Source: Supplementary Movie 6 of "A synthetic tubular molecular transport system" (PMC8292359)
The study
The authors use DNA origami to build long hollow filaments from barrel-shaped subunits, each about 64 nm long. A rod-like DNA "piston", about 40 nm long, is enclosed inside and the filament ends are capped. The system is cell-free. They image single pistons by TIRF fluorescence microscopy.

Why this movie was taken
It belongs to the experiments with an applied electric field. The filament is fixed to the cover glass through biotin and neutravidin, and invader DNA strands are added to undock the piston. Platinum electrodes in a flow chamber apply the voltage; in these experiments the field direction was inverted every 5 s. Barrels carry Cyanine-5 and the piston carries Cyanine-3. The two channels are merged, apparently with the filament in red and the piston in green. There is one panel, a strongly enlarged crop in which each camera pixel (a visible block) is 130 nm. Playback is real-time; no clock is printed, and the frame interval and the field direction in each frame are not given.

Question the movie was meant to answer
Does an applied, alternating electric field affect the position and movement of the piston relative to its filament, and if so how?

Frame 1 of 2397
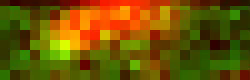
The system is a cell-free, one-dimensional track and slider made of DNA. Origami barrels, each about 64 nm long, stack end to end into a hollow filament that biotin-neutravidin holds to the glass. A 40 nm piston is threaded inside. Docking strands hold the piston until invader strands displace them. It can then diffuse along the bore by thermal motion, while the wall prevents sideways escape and the end caps keep it from leaving. DNA's phosphate backbone is negatively charged, so a field should pull a free piston toward the anode, although electroosmotic flow of counterions could oppose or alter that drift. Inverting the field every 5 s tests whether directed force can dominate random diffusion and drive the piston back and forth.

Here the Cyanine-5 barrels form a slightly curved filament spanning roughly 13 or 14 pixels, about 1.7 µm including blur, or on the order of 25 barrels. The brightest Cyanine-3 signal, a diffraction-blurred spot much larger than the piston itself, lies at one filament end. This opening image shares its noise pattern with the file's closing one, however, so it is probably a stray copy, and it should not be taken as the piston's starting position. Weaker Cyanine-3 pixels elsewhere look like background.

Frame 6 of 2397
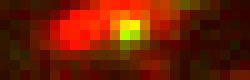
The piston lies inside the track, a little past the middle of the Cyanine-5 filament and away from both ends, as one compact Cyanine-3 spot beside the filament axis. It holds this place within a few tens of nanometres over the first sampled frames, so this interval does not yet show whether it is undocked and resting or still docked here. The barrels stay in place, so any later shift of Cyanine-3 along them will be the piston sliding.

The opening image would imply a jump of roughly 0.9 µm from the filament end within five frames. That jump rests on this one image, whose noise does not fit its neighbours, so it should not be counted as a run.

The slight sideways offset from the axis is probably channel misalignment rather than escape from the bore, and the compact spot suggests that the piston moved little during the exposure. A slide along the bore would show that invader strands have released it; runs that reverse with the field would favour electrical driving.

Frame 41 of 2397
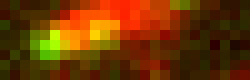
The piston now travels in an uneven, two-way fashion, pausing, slipping back and then running to one filament end, while the anchored barrels stay put. It first lingers near mid-filament, shifts about two pixels (0.2 to 0.3 µm) one way, and returns. It then advances roughly three pixels the other way, to another pause near the 29th and 35th frames, before the Cyanine-3 signal reaches the end, five to six pixels (about 0.7 µm) farther on.

In the last frame, Cyanine-3 is split between that pause site and the filament end, with weaker signal between them. Probably one piston made the run within a single exposure, although blending of successive frames or a second piston could look similar.

Hesitation and reversal fit thermal diffusion, perhaps with transient sticking to the bore wall. The final fast run could be the field pulling the piston toward the anode; prolonged residence at this cap, followed by a return, would support that.

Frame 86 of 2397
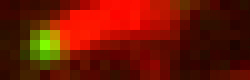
The piston has completed its run and is now held at the filament end. From about frame 45 to 86, its Cyanine-3 signal stays compact at this end, wavering by less than a pixel while the anchored barrels do not move. Cyanine-3 at the mid-filament pause site is gone, so a second, parked piston is now unlikely; the split signal was probably one piston caught in transit, or blended frames.

This is the prolonged residence the last note asked for. A piston that covered about 0.7 µm within four frames to get here should, if diffusing freely, have wandered back inward. Something therefore confines it, most likely the field pressing it against the cap. If so, confinement within roughly 130 nm would need only about 0.03 pN (thermal energy divided by that distance). Sticking or rebinding near the cap could look the same; prompt release and a run to the opposite end upon field reversal would favour electrical holding.

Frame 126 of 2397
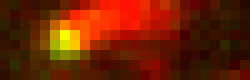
The piston has started to come away from the filament end after a long stay. Through frame 119 its Cyanine-3 signal remains within about a pixel of the end. By frame 126 it lies roughly two pixels farther inward, about 0.25 to 0.3 µm or four barrel lengths, while the anchored barrels stay put. The release therefore falls within the last seven frames, and it weakens permanent sticking or irreversible rebinding near the cap.

The piston keeps a compact core, but weak Cyanine-3 now extends farther along the bore, so it may have moved during this exposure.

This could be the start of a field-driven return after reversal, or a thermal excursion while the field still pushes outward. At the roughly 0.03 pN estimated earlier, such an excursion would cost only about twice the thermal energy, yet none this large appears in the sampled frames of the preceding stay of some 80 frames, when the piston keeps within about 0.15 µm of the end. That leans toward reversal. A sustained run to the opposite end would support it; a prompt return to this cap would favour thermal fluctuation.

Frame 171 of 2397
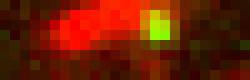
The piston has crossed almost the whole filament and is now held near the opposite cap, so the displacement at frame 126 was the start of a sustained run, not a brief thermal excursion. It moves two to three pixels farther in by frame 133, then about seven (0.9 µm) by frame 141, some 1.2 µm or 19 barrel lengths in all, while the Cyanine-5 barrels stay anchored.

From frame 141 to 171 it stays near this end, apart from a slip inward of one to two pixels, about 0.2 µm, at frame 156, undone by frame 163. Such a prompt return fits a weak, steady push toward the cap with thermal energy jostling against it, and argues against sticking.

Dwells at both ends joined by a fast run are what field inversion should produce, though one traverse cannot exclude chance. If inversion set the timing, the roughly 85 frames between arrival at the first end and departure suggest another release near frames 210 to 220.

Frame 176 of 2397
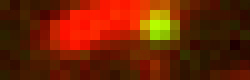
The piston remains held near the same cap, and nothing new has happened: its Cyanine-3 signal stays compact while the anchored Cyanine-5 barrels keep their place. At frame 172 the signal leans inward by roughly half a pixel (about 65 nm, one barrel length), and by frame 175 it is back. This is small enough to be photon noise, so it cannot be counted as a step between barrels, though thermal jitter against the cap would look much the same.

The piston has now spent about 35 frames near this end, apart from the one brief slip at frame 156. Free diffusion at the speeds seen earlier would probably have carried it farther inward, so the continued stay adds modest support for a steady push toward the cap. Five quiet frames cannot by themselves separate that push from weak binding at this site. The test is still whether the piston leaves near frames 210 to 220.

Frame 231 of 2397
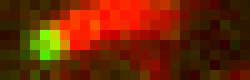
The piston has made its return run: it leaves the second cap between frames 185 and 194 and is back at the first end by frame 203, about 1.4 to 1.5 µm (some 22 to 23 barrels) in at most 18 frames, while the anchored Cyanine-5 barrels hold their place. At frame 194 its Cyanine-3 is dim and smeared over about five pixels of the bore, as expected if it slides roughly 0.6 µm within one exposure, although frame blending could add to this. It then stays compact at the cap to frame 231, shifting by less than a pixel.

A complete round trip, with stays at both caps, strengthens the case for a reversing force over free diffusion. The departure came earlier than predicted: successive departures lie about 65 to 70 frames apart, not 85. The earlier estimate probably failed because the first arrival need not have followed a reversal. If the field sets this rhythm, the next departure should fall near frames 250 to 265.

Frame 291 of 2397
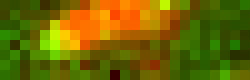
The piston is still held at the first end and is not released in this interval. Its Cyanine-3 signal stays compact there, leaning inward by less than one pixel in frames 271 to 285 and by at most about 0.15 µm near frame 289, no more than the wobble seen in earlier stays. The anchored barrels keep their place. The brighter, noisier Cyanine-3 background probably reflects display scaling to a piston that has dimmed through blinking or bleaching, which also makes the small lean less reliable.

At 291 a second Cyanine-3 peak appears near the opposite cap, roughly 1.4 to 1.5 µm away. Weaker signal stands at that same spot in earlier frames, when the piston is clearly at the first end, so it is a separate faint source and not a crossing.

The 65 to 70 frame departure rhythm is therefore not supported: the piston has now stayed here for some 95 frames, past the predicted departure. Either the field has not yet reversed, or it has reversed and the piston lags, for instance through weak binding near this cap. A late but complete run to the opposite end would fit both; its timing against later reversals would separate them.

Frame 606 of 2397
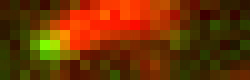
The piston makes two more round trips, and its returns to the first end now show a clock. It leaves the first end near frame 337, touches the opposite cap only from about 349 to 357, and is back by 365. It leaves again near 449, is part-way along at 453 to 457, stays near the opposite cap from 461 to 521, is caught in transit at 525 to 529, and is back by 533. It then stays compact to frame 606. Each crossing is about 1.45 µm, the anchored barrels hold their place, and the caps still contain the piston.

Departures from the opposite cap, near 191, 359 and 523, are 164 to 168 frames apart. Departures from the first end, near 125, 337 and 449, are spaced unevenly, by 212 and 112 frames. One direction is therefore well timed and the other can lag. This favours an alternating field over chance, since free diffusion would keep neither. If one cycle is two 5 s inversions, each frame lasts about 60 ms.

The late start at 337 and the brief visit that followed fit a piston that stayed on at the first end after the field reversed and was pulled back at the next reversal. Weak binding near this cap, or a biased force, could cause that.

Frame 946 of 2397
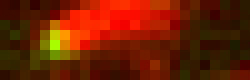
The piston makes two further round trips in a steady rhythm, so neither the track nor the slider shows sign of failing: the Cyanine-5 barrels stay anchored, the caps still hold, and Cyanine-3 remains one compact spot. In the first trip it leaves the first end near frame 633, reaches the opposite cap (about 1.45 µm away) by 661, and is back by 697. In the second it starts inward near 797 to 801, is most of the way across by 817, sits at the opposite cap from 821 to 857, and is back by 877.

The two departures from the opposite cap, near 691 and 861, are about 168 frames apart and continue the earlier returns; the two from the first end, 633 and 801, are 168 apart. Chance diffusion would hardly maintain this. The position some 0.3 µm short of the opposite cap at 861 is the start of the return on schedule, because the piston keeps moving toward the first end in the frames that follow.

Outward runs are less smooth than returns can be. The piston halts for several frames at about 0.75 and 1.15 µm on the first trip and creeps between 0.55 and 0.75 µm on the second, whereas it covers about 1.2 µm within four frames near 691. Probably the bore is uneven and the piston catches briefly at particular places. At 946 it lies roughly one pixel inward, when the next departure is due, but thermal jitter could do the same.

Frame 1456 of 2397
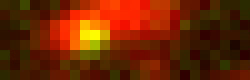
The piston is still driven from cap to cap in step with a steady rhythm, after some eight cycles since frame 126. It makes three round trips here: out near frame 953 and back by 1033, out near 1125 and back by 1205, out near 1277 and back by about 1373. It stays near the opposite cap from 981 to 1021, 1141 to 1189 and 1289 to 1353. It then stays at the first end until 1441. Departures from the first end are 152 to 172 frames apart and those from the opposite cap 164 to 168; free diffusion has no clock to hold that phase.

The piston starts out again near 1445, but from 1449 to 1456 it stands about 0.6 µm inward, or nine barrels, instead of running on. It paused near the same place at 953 to 961, and at about 0.75 µm at 1125 to 1133, before completing those runs. Probably local features of the bore, such as a misaligned junction or leftover docking strand, catch it briefly while the field pulls.

The last two stays are equal, about 64 frames each, as symmetric inversion should give, which weakens the suggestion of a lasting bias. Cyanine-3 is dim and spread over four to five pixels at 1286, probably because the piston slid during the exposure. Direct electrophoretic pull and electroosmotic drag remain indistinguishable without the field direction.

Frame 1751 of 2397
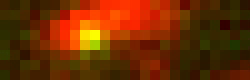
The piston still follows the rhythm through most of this interval, but at the end it stops short inside the bore and begins to hop back and forth there. It first remains at about 0.6 µm from the first end until frame 1485, a pause of nearly 40 frames, then runs to the opposite cap by 1493. It leaves that cap near 1527 and is at the first end from 1537 to 1625. It leaves again near 1629 and is at the opposite cap, about 1.45 µm away, from 1645 to 1697. These departures keep the earlier phase.

The return that starts at 1701 is different. The piston halts at about 0.77 µm until 1709, and from 1713 to 1751 it moves repeatedly between about 0.35 and 0.6 µm from the first end, without reaching the cap. The anchored barrels hold still. Earlier returns were complete within some 20 frames.

The pause at 0.6 µm before 1485 shows that a site in the bore can hold the piston for a while and then let go, perhaps a misaligned barrel junction, weak contact with the wall, or rebinding of a docking strand. Repeated moves in both directions after 1713 do not look like a steady pull against one trap. They suggest thermal hopping between neighbouring sites, with the push toward the first cap weak or absent. A run at the next expected reversal, near frame 1796, would show that the field still acts.

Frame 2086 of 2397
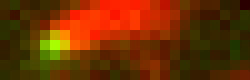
The piston stays in the same inner stretch of the bore for most of this interval, hopping between two places, and no longer follows the rhythm. From frame 1752 to 2009 it moves irregularly between about 0.35 and 0.6 µm from the first end, a step of roughly four barrel lengths, sometimes changing place within four frames and sometimes staying for tens of frames. It was therefore never freed from this region, nor held at one point in it. It reaches the first end by frame 2013 and remains there to 2086, while the Cyanine-5 barrels stay anchored.

Reversals expected from the earlier cycle near frames 1796, 1868 and 1963 pass without a run to either cap. The escape to the first end comes some 25 frames before the next reversal that should pull it that way, near 2036, so it gives no support for field driving; thermal motion is enough.

Hops in both directions favour thermal motion over shallow traps, perhaps rough barrel junctions or brief strand contacts. Two explanations remain for the missing runs: the driving force has gone or become weak, or the traps now outweigh it. Free passage in both directions argues more for the first. Departure near 2130 would show that shuttling has resumed.

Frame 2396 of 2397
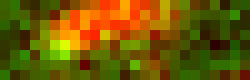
The piston now mostly stays at the first end, and cap-to-cap shuttling is not seen again before the movie closes. It remains within about 0.2 µm of this end until frame 2209, then makes one partial excursion from 2213 to 2233, to about 0.35 to 0.5 µm inward, the same stretch where it hopped before. It is back by 2237 and stays there, while the anchored barrels hold still. Departures expected from the earlier rhythm near 2130 and 2297 do not occur.

Even before its signal fades, the piston rests about 50 nm farther inward, on average, than in most earlier driven stays. This is near the limit of measurement, but it would fit a piston no longer pressed against the cap. From about 2317 its Cyanine-3 is much dimmer relative to background, probably from dye bleaching or blinking, so the small wobble after that is unreliable.

A switched-off or weakened field would explain the missed reversals, leaving the piston to thermal motion among weak binding sites; a rougher bore or binding near this cap could add to it. Overall, the earlier rhythmic runs of about 1.4 µm show a piston driven both ways along its filament. The behaviour here shows what it does without such rhythm, but cannot by itself say whether the force stopped or was overcome.

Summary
The Cyanine-5 barrels form an anchored, capped filament about 1.7 µm long, and the Cyanine-3 piston slides inside it. Thermal motion jostles the piston, while a reversing field very probably supplies direction.

Frame 1 is a near copy of the last frame, so the piston's real start is inside the bore, about 1.1 µm from the first end. It reaches that end near frame 41, leaves near 125, reaches the opposite cap by 141 and is back by 197. In all it makes ten outward trips, starting near 125, 337, 449, 633, 801, 953, 1125, 1277, 1445 and 1629. Departures from the opposite cap are strikingly regular, 164 to 172 frames apart; those from the first end vary from 112 to 212. If one cycle is two 5 s inversions, each frame lasts about 60 ms, and the fastest run (about 1.2 µm, frames 689 to 693) reaches about 5 µm/s. After 1701 the rhythm is gone: the piston hops between about 0.35 and 0.6 µm from the first end until 2009, reaches that end by 2013, and stays except for an excursion from 2213 to 2233.

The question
Mostly answered. The piston shuttles about 1.45 µm between the caps with sustained stays at both, while the barrels hold still. Two comparisons support field driving. In the study's other electric-field movie (Supplementary Movie 7), with the same number of frames, a piston in another filament switches sides within a few frames of most of these reversals and also loses its rhythm near frame 1700; both were probably cut from one recording, though this is not stated. In Supplementary Movie 4, which is not described as field-driven, a released piston wanders irregularly and spends most of its time away from the ends of its range. A shared clock is hard to explain by diffusion or by one filament's defects, so the alternating field very probably drives the piston and holds it near each cap. The movie gives no field direction, no voltage record and no confirmed frame interval, so it cannot show which electrode attracts the piston, or separate electrophoresis from electroosmotic drag.

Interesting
First, regular shuttling is lost after 1701 here and at the same time in Supplementary Movie 7. The regular phase lasts about ten cycles, or 100 s. The simplest reading is that the voltage was switched off, so the late part would be an internal field-free comparison. I am fairly confident that the cause is shared, less that it is a switch-off rather than an electrode failure. A current record alongside position would settle it.

Second, the piston repeatedly pauses at particular places, about 0.35, 0.6 and 0.75 µm from the first end, both during driven runs and afterwards. A misaligned barrel junction or an undisplaced docking strand could make such shallow traps. I am confident in the sites, less in the cause. Electron microscopy of filaments and pistons lacking docking strands would test this.

Third, release from the first end lags while release from the opposite cap does not. Compared with the piston in Supplementary Movie 7, this one leaves the first end about 60 frames late near 337 and 20 to 25 frames late near 633 and 801, but leaves the opposite cap within about eight frames every time. Weak binding at or near the first cap could make release a chance event that the field only favours. My confidence is moderate. Release delays measured against voltage, salt and cap sequence would test it: binding predicts broadly distributed delays that shorten with voltage.

